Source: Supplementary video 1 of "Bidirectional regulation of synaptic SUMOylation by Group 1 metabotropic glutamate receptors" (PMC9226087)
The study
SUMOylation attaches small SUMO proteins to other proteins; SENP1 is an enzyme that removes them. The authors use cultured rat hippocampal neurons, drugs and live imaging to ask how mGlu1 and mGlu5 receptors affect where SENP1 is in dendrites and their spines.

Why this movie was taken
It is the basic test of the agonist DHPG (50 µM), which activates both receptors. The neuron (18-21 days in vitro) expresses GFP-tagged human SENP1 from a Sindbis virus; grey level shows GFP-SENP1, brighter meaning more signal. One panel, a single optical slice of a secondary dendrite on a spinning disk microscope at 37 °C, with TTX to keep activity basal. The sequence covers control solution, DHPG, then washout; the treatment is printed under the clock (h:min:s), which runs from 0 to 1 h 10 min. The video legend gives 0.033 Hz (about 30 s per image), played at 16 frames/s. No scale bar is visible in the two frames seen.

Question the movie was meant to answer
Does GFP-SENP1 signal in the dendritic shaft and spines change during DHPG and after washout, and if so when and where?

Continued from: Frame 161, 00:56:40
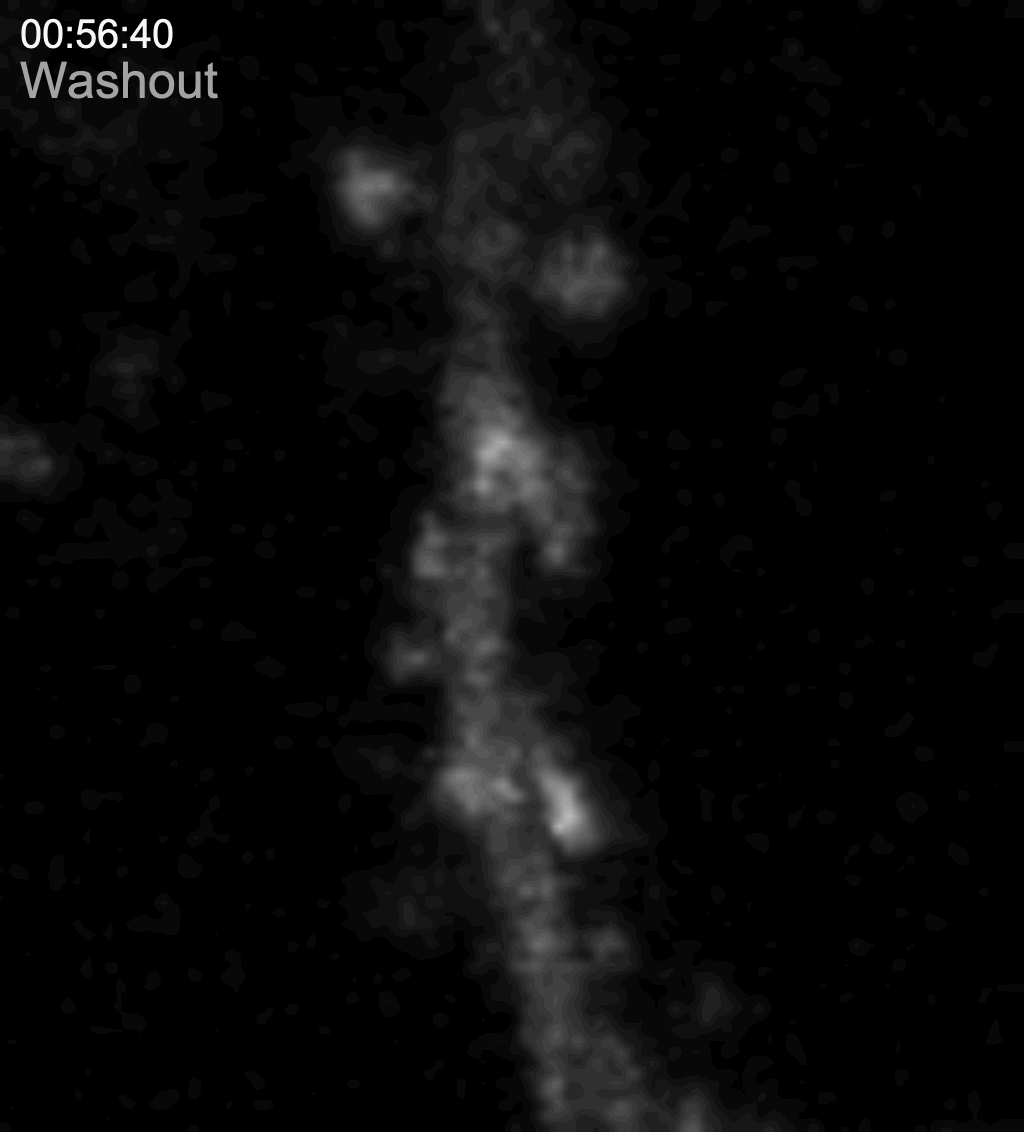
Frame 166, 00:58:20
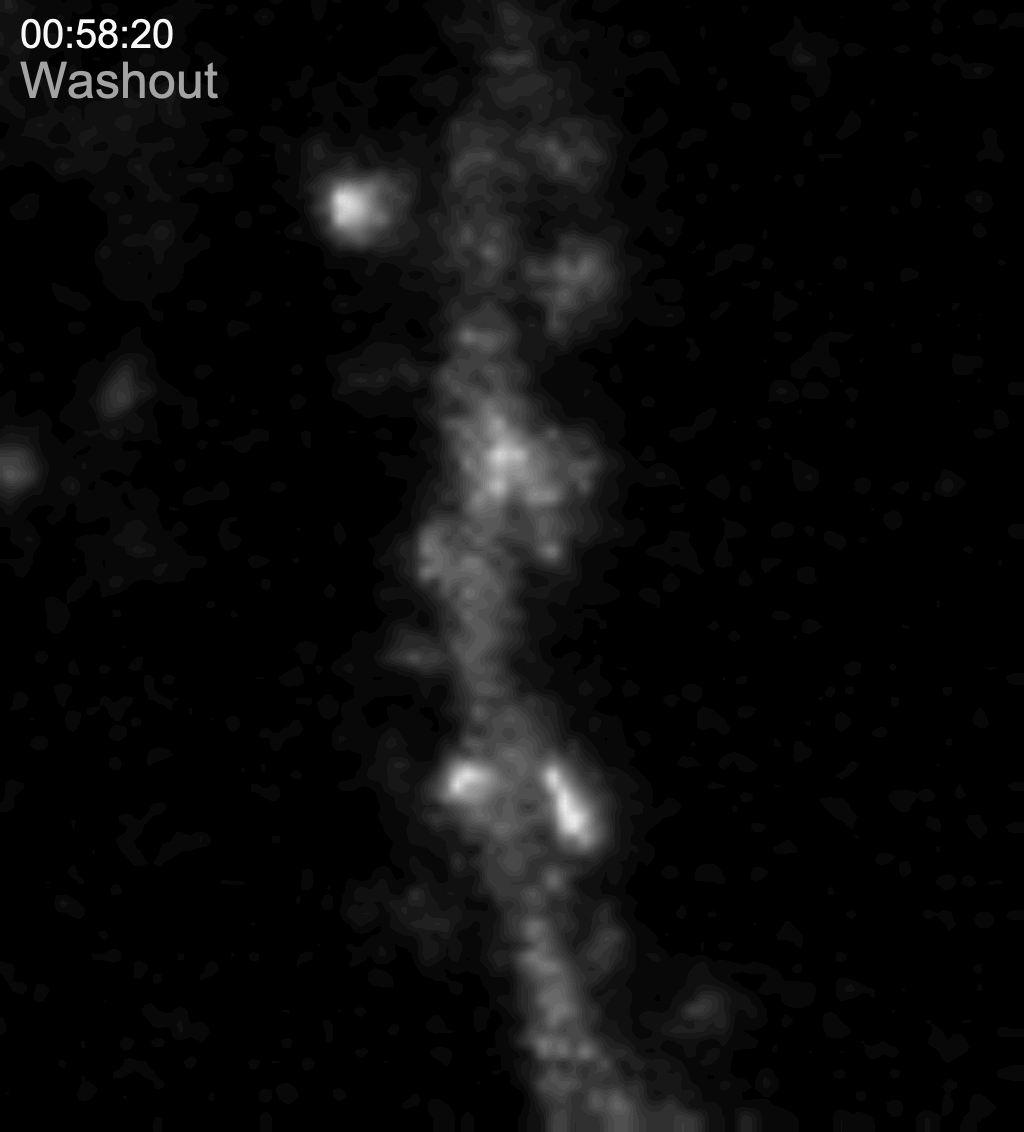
About three minutes into washout, the neuron regains SENP1 signal in several spines, so the fall at the start of washout was not the beginning of a steady loss. The upper left head brightens step by step from 57:00 and is compact by 58:20. The shaft-edge spot tightens from 58:00, and the lower right spine is sharper at the end. Agonist-dependent binding could outlast DHPG, because kinase signalling and the phosphorylation it leaves can persist after the receptors fall silent. However, faint structures away from the shaft also sharpen at 58:20, so a settling optical slice could explain part of the recovery.

The upper right head stays soft and is weaker at 58:20, making it the one established spine still compatible with SENP1 release. At mid-shaft, the spot stays broad and the right protrusion merges with it, probably through spine motility. The shaft remains filled, with no clear transfer between compartments.

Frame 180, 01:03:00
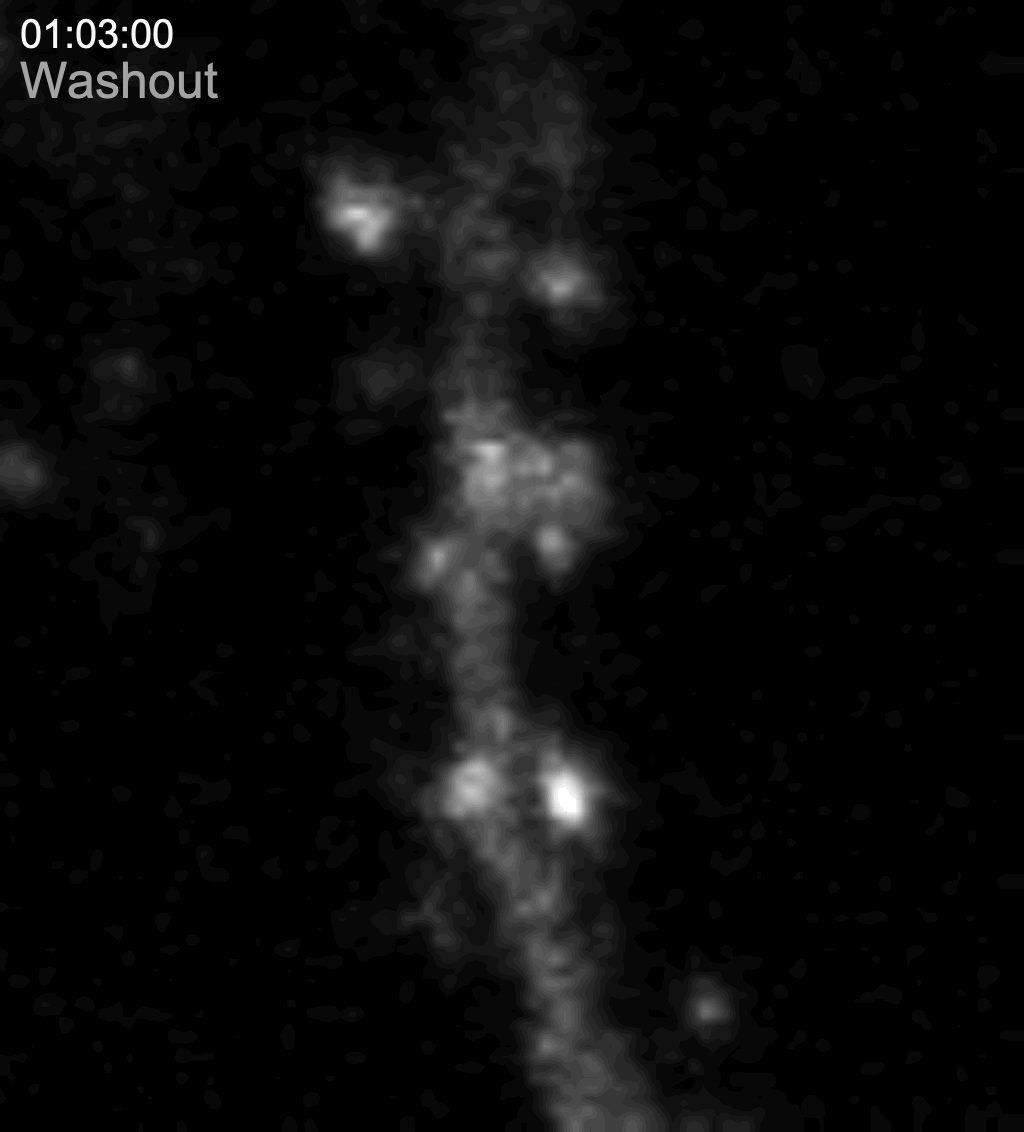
About eight minutes into washout, the neuron still concentrates SENP1 in its main spines, so removing DHPG has not emptied them. The upper right head, which I read as the one possible case of release, regains a compact signal by 59:00; it eases again after about 1:01:20 but stays above its low at the start of washout, so simple release no longer explains it. The lower right spine stays strong and climbs from about 1:01:20 to its brightest and roundest yet at 1:03:00, about two and a half times its control level. The upper left head dims and becomes irregular from 1:01:00 to about 1:02:20, then recovers partly, always well above the adjacent shaft. Binding that outlasts receptor activation could explain this retention, although stable binding sites that do not need the agonist would do so too.

The mid-shaft brightens as a whole from about 58:40 to 1:00, then loses its central peak and spreads toward the right protrusion, whose lower tip stands out as a small head by 1:03:00. Spine motility or SENP1 exchange could produce this. The upper shaft fades by roughly a fifth late, but only the lower right spine rises in step, so bulk transfer remains unproven.

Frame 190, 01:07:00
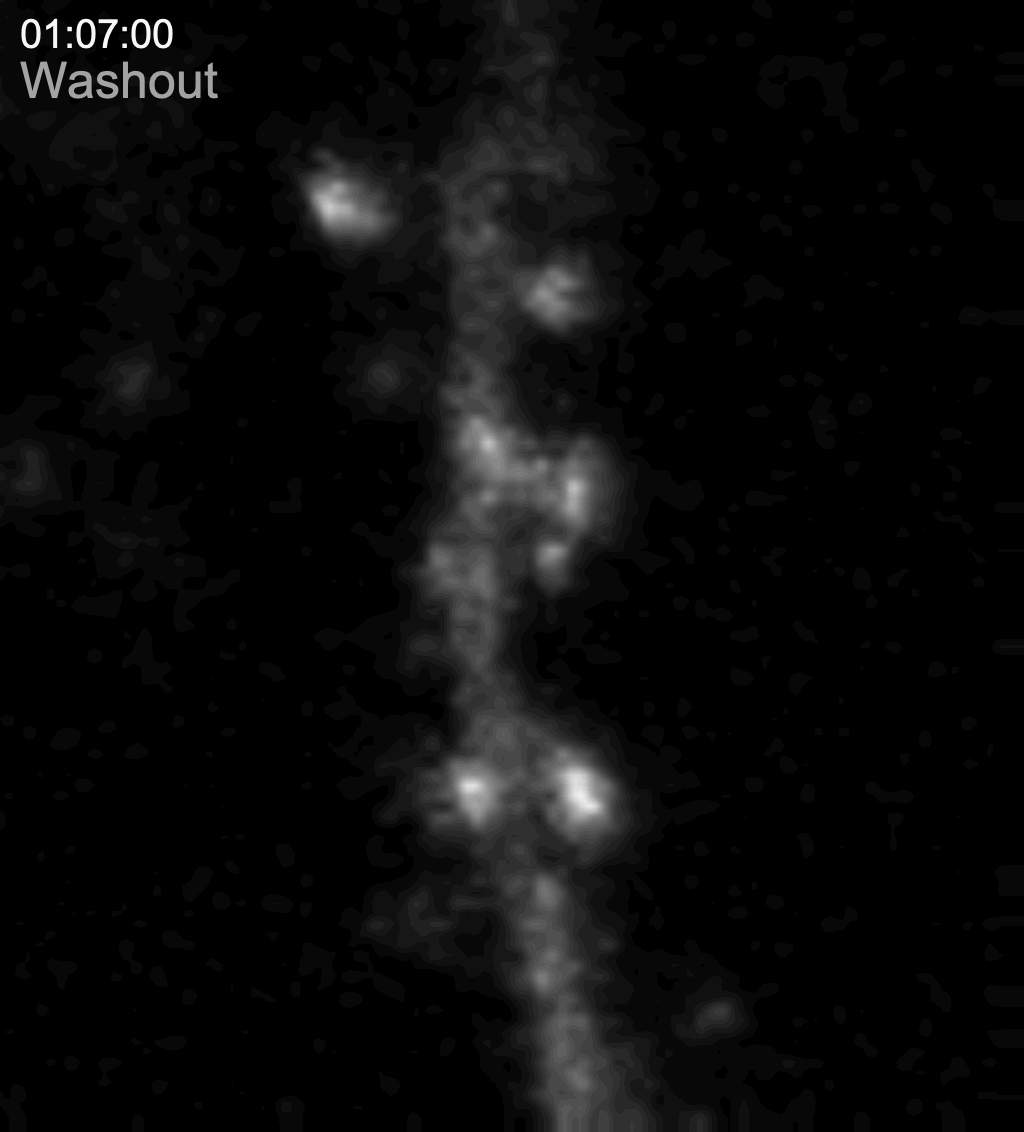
About 12 minutes into washout, the neuron still concentrates SENP1 in its main spines, so retention has now outlasted DHPG well beyond the few seconds that free protein usually needs to cross a neck. The upper left head becomes rounder and, with flicker, brighter from about 1:04:00 to 1:06:00, then elongates by 1:07:00 without losing its enrichment. The lower right spine softens at 1:04:40 and recovers by 1:05:00, and the shaft-edge spot opposite tightens from about 1:05:30. The small head below the upper left spine shows briefly at 1:04:20 to 1:04:40, as if passing through the slice. Lasting phosphorylation or basal binding sites could hold the enzyme; this dendrite alone cannot separate them.

The mid-shaft pool is less stable: the left bulge blends into the shaft, and the broad central patch weakens by 1:07:00. The right protrusion's outer part brightens then, joined to the shaft by a short bridge, so their earlier merging was probably a spine pressed close to the shaft. The upper shaft stays at its fainter level but remains filled, so its fading has levelled off rather than become a drain.

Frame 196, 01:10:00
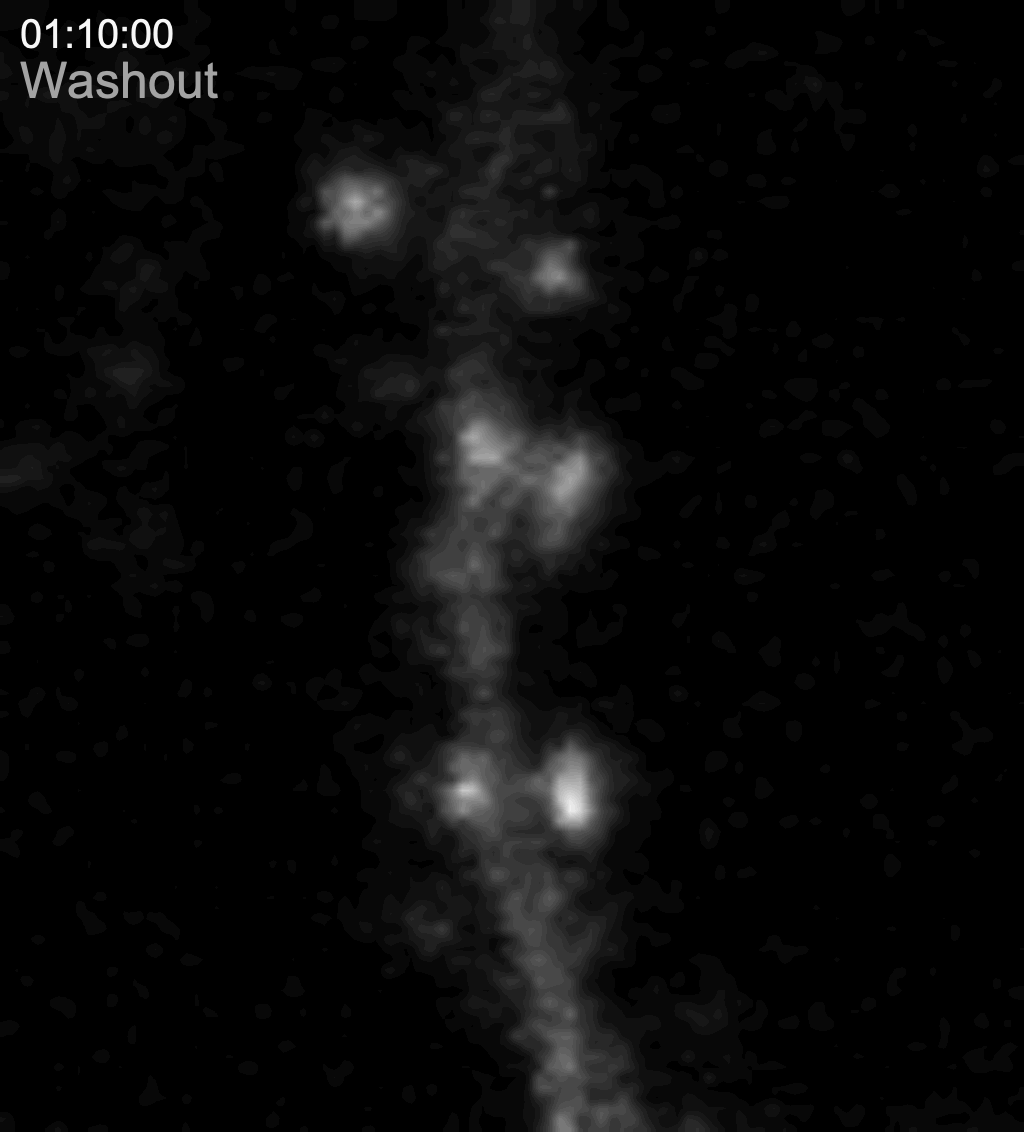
About 15 minutes into washout, the neuron still keeps SENP1 in its main spines while the upper shaft beside them fades a little further. The upper left head rounds up by 1:08:30, then dims by about a fifth to 1:10:00, and the upper right head ends smaller, so neither has gained the enzyme the shaft appears to lose. The lower right spine stays strongest. The upper shaft had levelled off but fades again from about 1:08:30; because the shaft also blurs, tilt out of the optical slice is likelier than export of SENP1, and bleaching may add to it.

The mid-shaft pool gathers briefly by 1:08:00, then spreads, and the right protrusion's two parts merge by 1:10:00, probably through spine motility.

Overall, this dendrite fits a slow, spine-specific build-up of SENP1 that outlasts DHPG, probably through binding: over these last minutes the upper left and lower right heads average about twice their control-period signal or more. Most heads were no brighter than the shaft before the drug, but those two had already begun to gain, so showing that mGlu1/5 caused the rise needs spine-to-shaft ratios from many spines and an untreated control.

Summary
Neurons adjust how long synaptic proteins stay SUMOylated partly through the amount of SENP1 in each spine, which reflects entry through the neck, binding inside and exit. At the start, this dendrite's SENP1 fills the shaft, and most spine heads are no brighter than the shaft. Before DHPG, the lower right head gains from about 3 min and the upper left from about 5 min. During DHPG (10:00 to 55:20), SENP1 builds up slowly at selected sites: the shaft-edge spot from 11:40, the upper right head with fluctuations, the lower right head, and the upper left head most clearly from about 35 min. From 41 to 55 min the upper left head averages about 2.5 times its control-period signal, the lower right about 1.9 and the upper right about 1.4, while the upper shaft is essentially unchanged on average. Signal drops abruptly at washout, recovers by about 58:20, and the gains largely persist to 1:10:00, except that the upper right head shrinks back toward control.

Free protein usually crosses a neck within seconds, though a few spines exchange almost nothing for minutes [PMC4255500], so this enrichment suggests binding or steady replacement. Earlier work found that mGlu5 activation slows SENP1's exit and makes it accumulate in spines [PMC8218484]. Gq and protein kinase C signalling could strengthen binding, but this movie does not show the pathway.

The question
The movie answers this mostly yes for location, less for cause. SENP1 rises in several main spines relative to the shaft, over tens of minutes, and 15 minutes of washout does not reverse it. My running notes, stressing short fluctuations, underplayed this long rise. Bleaching cannot brighten heads. Focus could contribute: late on the upper shaft fades while the lower shaft brightens, as a tilting slice would do, but the upper left head had already more than doubled beside an unfaded shaft. No matching loss from the shaft shows transfer.

Onset is the weak point. Only the shaft-edge spot jumps soon after DHPG; the upper left and lower right heads were gaining about as fast before the drug. In a companion movie without DHPG, under the mGlu1 blocker JNJ16259685, some spines also brighten two- to threefold over a steady shaft, so slow gain is not unique to the agonist. One dendrite without a drug-free control cannot establish causation.

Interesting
First, neighbouring spines hold SENP1 differently: the lower right head doubles while the small heads below the upper left spine and above the upper right spine end DHPG dimmer than in control. This could reflect different numbers of binding partners or receptors, or heads leaving the slice. I am confident of the difference, less of its cause. FRAP or photoactivation of single spines, followed by staining for mGlu5 and PSD-95, would test it.

Second, the protrusion right of the mid-shaft is faint and flat until about 20 min, then climbs through DHPG and washout to more than 2.5 times its control signal. It could be a spine growing, or one moving into the optical slice; confidence is low. Z-stacks with a volume-filling second fluorophore, with and without DHPG, would separate these.

Third, the mid-shaft spot repeatedly spreads and regathers near the same place between 41:40 and 54:00. This could mark a reusable shaft binding site or an overlying spine. I am fairly sure of the recurrence, unsure of its identity. Super-resolution z-stacks with postsynaptic and organelle markers would distinguish them.

